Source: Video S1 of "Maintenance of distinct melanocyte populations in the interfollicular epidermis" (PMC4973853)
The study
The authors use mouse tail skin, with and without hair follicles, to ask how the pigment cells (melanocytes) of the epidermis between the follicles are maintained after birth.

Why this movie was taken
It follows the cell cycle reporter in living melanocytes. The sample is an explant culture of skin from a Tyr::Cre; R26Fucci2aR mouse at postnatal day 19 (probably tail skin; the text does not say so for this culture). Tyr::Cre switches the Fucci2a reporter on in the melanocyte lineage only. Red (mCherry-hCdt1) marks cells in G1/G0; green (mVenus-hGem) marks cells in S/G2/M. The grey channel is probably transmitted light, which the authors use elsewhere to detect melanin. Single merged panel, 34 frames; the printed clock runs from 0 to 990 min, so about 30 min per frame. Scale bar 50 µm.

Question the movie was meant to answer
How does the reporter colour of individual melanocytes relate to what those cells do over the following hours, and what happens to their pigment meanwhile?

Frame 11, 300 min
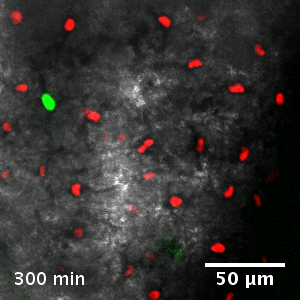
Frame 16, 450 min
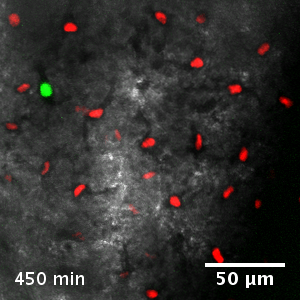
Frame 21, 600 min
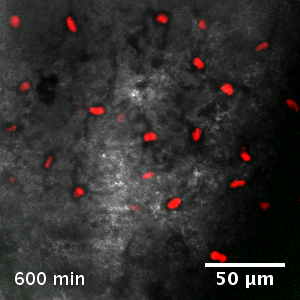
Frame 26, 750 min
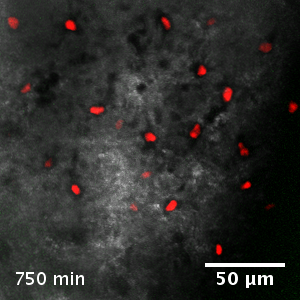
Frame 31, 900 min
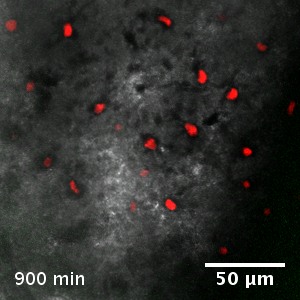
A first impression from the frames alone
Very long reporter-dark interval after probable mitosis. The frames show hGem spreading and disappearing in both cells (frames 10-12 and 17-19). No recognisable hCdt1 pair follows for about 11 h and 7.5 h. hCdt1 should rebuild in G1 daughters. The upper cell keeps a changing pigment body, which argues against simple loss there. I infer either unusually slow hCdt1 rebuilding in newborn melanocytes, daughters outside the optical plane, or failed division or death, mainly for the lower cell. If the delay is real, reporter-dark melanocytes are missed in Fucci counts, and bright hCdt1 would mark cells long settled in G1/G0.

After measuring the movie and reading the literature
Newly divided pigment cells stay unmarked for hours
After two of two marked pigment cells in cultured mouse skin divided, the red resting-phase marker was not seen again at either spot before filming ended 7.5 and 11 hours later, but only one spot can be judged, the cause was not tested, and a shorter unmarked gap is already known for this kind of marker.

Not testable here: raw red levels, depth, death, and the return of red, which no cell in this movie shows. So the cause of the dark interval is not established.

What is seen: two melanocytes begin in S/G2/M (green) and both lose green. In the upper cell hGem is compact to frame 16, spreads at frames 17-18 and is gone at frame 19. Its pigment is then a round ball and becomes lobed by frame 20, the expected look of rounding and division. The lower cell does the same at frames 10-12 with faint pigment. In 2 of 2 cells no displayed red follows, for at least 450 and 660 min, to the end of the file, and no lasting red nucleus is born elsewhere after frame 10. The first reader's observation holds.

How much the absence means: the display clips red at zero and saturates bright nuclei, and the median red nucleus falls to 0.34 of its start. Near the upper site the nearest neighbour falls to 24% of its start. Pasting that neighbour at the site, it is found at 12-48% of its own current brightness, depending on frame and assumed floor; the dimmest local nucleus needs up to 68% at the last frame. So the test excludes a pair as bright as its neighbours, not a dim one. The upper pigment body stays darker than every random control spot. At the lower site neighbours vanish and the pigment ends inside the random range, so its 11 h is not evidence of slow hCdt1.

Explanation: a dark early-G1 gap is ordinary for this reporter family. The nearest paper opened reports black daughters for a few hours in a bicistronic Fucci line; another says existing Fucci(SA)2 animals cannot follow early G1; hCdt1 accumulates in quiescent cells, making long-settled neighbours brighter. I put this at about 50% for the upper cell. Daughters out of plane, a stalled division, or death with a pigment clump remain open; the lobes never clearly part in 7.5 h. Melanin hiding is unlikely alone.

The source paper marks both divisions in Figure 3C, but its panels stop at 570 min and it does not mention the dark interval; Figures 1 and 2 hold no Fucci data. What is left as new is a longer lower bound from one usable cell. The original Fucci2a paper, which may hold the kinetics, could not be opened. The caution about Fucci counts is sound but follows from a known limitation.

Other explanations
1) Daughters out of the confocal plane or tissue drift. Lower cell: most likely (about 60%), since neighbours vanish and its pigment is no darker than random spots by the end. Upper cell: about 20%; its nearest red neighbour stays in view but falls to 24% of its start, and transmitted light sections depth poorly, so a persisting pigment body does not place the nuclei in the plane. 2) Failed or stalled division, or death leaving a pigment clump (upper about 20%). For: the lobes stay joined or touching for 7.5 h, no dendrites clearly re-form, and the explant loses contrast. Against: no clear fragmentation; untested without a death marker. 3) Melanin hiding the nuclei as the sole cause (upper about 10%): the body is very dark at first (0.12 of surround) but lightens to 0.58 with still no red, and other nuclei show red where grey is 0.2-0.5 of surround (grey under red may be altered by the merge). 4) Fading or bleaching: real; it contributes to every reading but cannot alone erase a pair as bright as the neighbours.

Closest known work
Nearest opened: PMC4178124, human beta-cell Fucci lines including a bicistronic one; green vanishes at the end of mitosis and daughters are black 'for a few hours' until orange is detectable. Same phenomenon; different cells and fluorophores. Left as new: a longer lower bound (7.5 h, one usable pigmented melanocyte in tissue), cause unknown. PMC13705591 (opened): existing Fucci(SA)2 animal models cannot track cells through early G1; the same limitation stated generally. PMC3774768 (opened): hCdt1 accumulates after cycle exit, G0 brighter than cycling G1; the 'bright means settled' idea in lymphocytes. PMC6251972 (opened): Fucci2a biosensor in NIH 3T3 and mice; no mitosis-to-red delay in the passages read. PMC4729835 (opened): embryonic melanoblast cycle times, no Fucci gap in the passages read. PMC4613862, the original Fucci2a paper, could not be opened and may hold the kinetics.

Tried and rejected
Repeated or spliced frames: none, frame differences are steady after the first few frames. Hidden dim pair: none in stretched, averaged red or in the brightened red view of the upper site (which includes grey). Late red pair elsewhere that could be migrated daughters: none. The red nucleus beside the upper pigment body and the two-lobed one right of the lower site are tracked from frame 1, so neither is a daughter. My first sensitivity figure of 8-25% used one steady bright nucleus; local nuclei give a weaker limit, so I withdrew it as the limit for the sites. My first statement that the upper body keeps 85% of its darkness ignored background; the control is now given.

